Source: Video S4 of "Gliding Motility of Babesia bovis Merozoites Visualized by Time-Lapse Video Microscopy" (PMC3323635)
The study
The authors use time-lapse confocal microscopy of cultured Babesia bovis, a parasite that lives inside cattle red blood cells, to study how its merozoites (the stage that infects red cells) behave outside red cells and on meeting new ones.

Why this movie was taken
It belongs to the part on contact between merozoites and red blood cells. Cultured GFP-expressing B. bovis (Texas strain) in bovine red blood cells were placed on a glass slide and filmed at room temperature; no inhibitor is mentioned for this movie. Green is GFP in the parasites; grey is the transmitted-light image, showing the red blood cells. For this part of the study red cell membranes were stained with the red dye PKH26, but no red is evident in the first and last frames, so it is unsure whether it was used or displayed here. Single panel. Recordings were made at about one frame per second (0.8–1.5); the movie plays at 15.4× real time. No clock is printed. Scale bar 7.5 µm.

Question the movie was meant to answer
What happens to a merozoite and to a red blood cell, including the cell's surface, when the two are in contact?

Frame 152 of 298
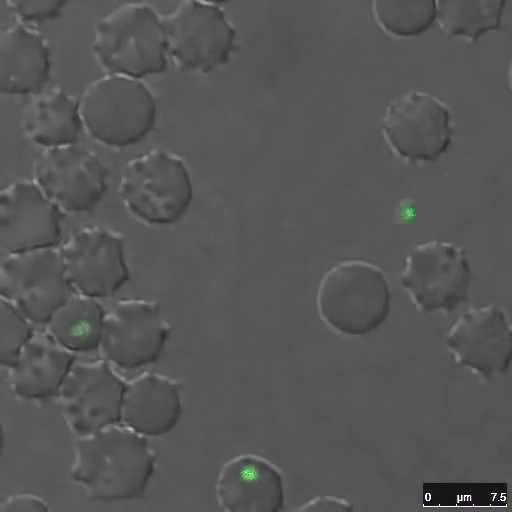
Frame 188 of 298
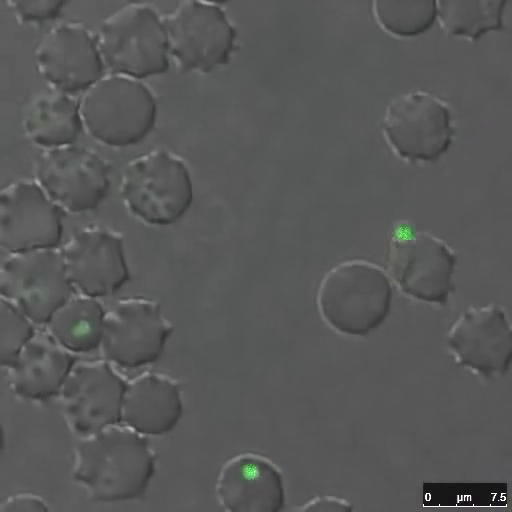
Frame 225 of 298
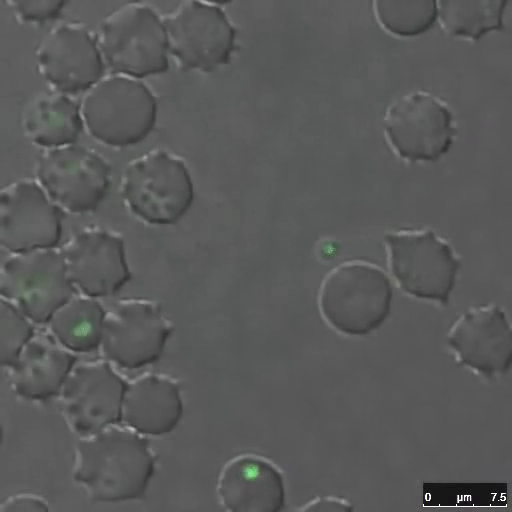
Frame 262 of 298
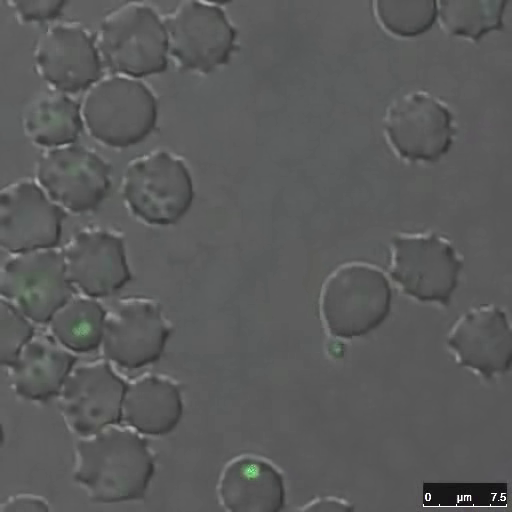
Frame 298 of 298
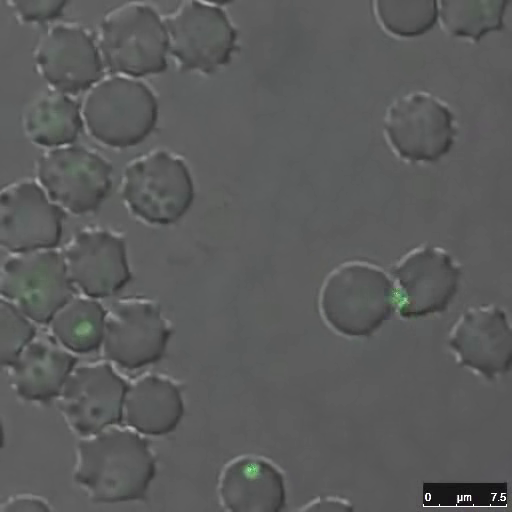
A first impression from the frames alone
Merozoite circles one red cell at nearly constant radius and angular speed. After release from the spiky cell, the merozoite travels about three quarters of a turn around the smooth cell, from above it to the opposite side of the same two-cell cleft. Estimated by eye from the sheets, it stays about 5 µm from the cell centre (cell radius about 3 µm) and advances roughly 3 degrees per frame. A narrow gap separates GFP and rim for much of the path, and the cell stays round until about frame 255. The notes call this skirting. A path concentric with the cell suggests guidance by it: a tether too thin to see, contact below the focal plane, or chance agreement with intrinsic circular gliding, which is known in other apicomplexan zoites. The later pear shape could then be a link becoming taut or shorter, not a new attachment.

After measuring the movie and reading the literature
A parasite glides most of the way round
One of four tracked free parasites crept about 250 degrees around a single red blood cell at a nearly steady distance, first with a small visible gap, then touching the cell, then dragging a point of its membrane along, before moving to a neighbouring cell.

What is missing comes first. This is one circuit by one of four tracked merozoites. No z-stack, membrane dye or motor inhibitor is available for it, and for the part before visible contact my chance test does not rule chance out.

The observation itself holds. After leaving a spiky red cell, the merozoite travels round the neighbouring smooth cell and returns to the pair from the other side: 253 degrees between frames 213 and 289, at 4.81 ± 0.29 µm from the centre of a 3.21 µm cell, 3.36 degrees per frame. A circle fitted to the path alone is centred 0.34 µm from the cell centre. Rate (2.5-4.2 degrees per frame) and radius are only roughly constant.

There are three phases. At 213-229 a clear strip separates parasite and rim; at 237-247 they abut. From 257-259 the cell is drawn into a point whose tip moves from 228 to 288 degrees with the merozoite, then stays as a corner when it leaves. The site of attachment thus moves along the outline, and deformation follows contact. That argues against a hidden link becoming taut.

Could it be chance or a habit of circling? Uncut pieces of the other tracks, placed at the same start, never match 213-255 (0 of 298) or the whole circuit (0 of 62), but do match 213-240 (22 of 382) and 213-229 (7 of 454). Habit is unlikely but not excluded: the parasite's other free stretches also turn net anticlockwise, yet it runs nearly straight at 129-146 and turns the other way on cells, and two of the three other tracks turn clockwise. The paper reports no circular gliding. GFP is dim throughout, and dimmer in contact than before, so it does not show that the early gap is an effect of depth.

My inference is ordinary gliding held near the cell by sliding adhesion once they touch. Guidance before touch is untested.

Repeats are weak: no full circuit in the other four movies; in Video S2 one merozoite skirts 48 degrees of a lone cell, raises a small point and leaves.

The source paper reports contacts with several cells, membrane pulling and a furrowed surface, citing this movie, but no circuit in text, captions or any of its five figures. Published relatives are B. divergens ASP3-knockdown merozoites gliding over red cells and malaria sporozoites circling pillars. What is left as new is one measured path with a travelling attachment point: real, modest, and of a known kind.

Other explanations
1) Chance arc for the first third, contact only afterwards (about 20%, and not excluded): for it, a check counts above and the off-centre early arc; against it, the smooth join to the contact phase. 2) Intrinsic circling (about 10%): for it, all three long free stretches of this same parasite turn net anticlockwise (-51, -177, -46 deg in a check, where minus is anticlockwise), as does the circuit, and 146-161 fits r 5.6 µm; one S3 window reaches 149 deg in 12 µm. Against it, it runs almost straight at 129-146 (-14 deg, clockwise, in 8.9 µm) and turns -94 deg on cells at 162-200; S3 A and S2 turn net clockwise; forced-anticlockwise resampling still rarely gives the circuit; the authors saw no circular gliding. 3) Invisible link, later taut (about 4%): against it, contact precedes deformation by about 10-20 frames and the tip slides round the cell; for it, S3 shows thin stained threads behind departing merozoites. 4) Flow or drift (about 1%): neighbouring cells stay put.

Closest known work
Nearest: PMC3323635 (opened), the source: contacts with several cells and membrane pulling in this same movie; new here is only the measured path and the moving attachment point. PMC10002801 (opened by passages; B. divergens): ASP3-knockdown merozoites keep gliding over the red cell surface, often contact several cells and rarely invade; same kind of behaviour, but a mutant, another species and no path geometry. PMC3116815 (opened by passages): Plasmodium sporozoites circle 10 µm pillars (about 60% at 6-7 µm spacing); but about 50% circle on plain glass too. PMC4594146 (opened by passages): sporozoite track curvature matches capillaries. PMC6148197 (opened by passages; B. divergens): deformation during invasion, no circuit in the passages read. PMC8379152 (opened by passages): nothing relevant found.

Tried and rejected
First cell fit rejected for a wrong centre. A check and the end of a check failed; redone in a check. No thread in averaged merozoite-to-cell strips, but compression would hide a thin one; the positive case is visible only with PKH26 in S3. GFP dimness as a sign of the early gap being out of plane: rejected, because it is dimmer still in the contact phase. The earlier S2 figure of about 60 degrees was by eye; measured 48.

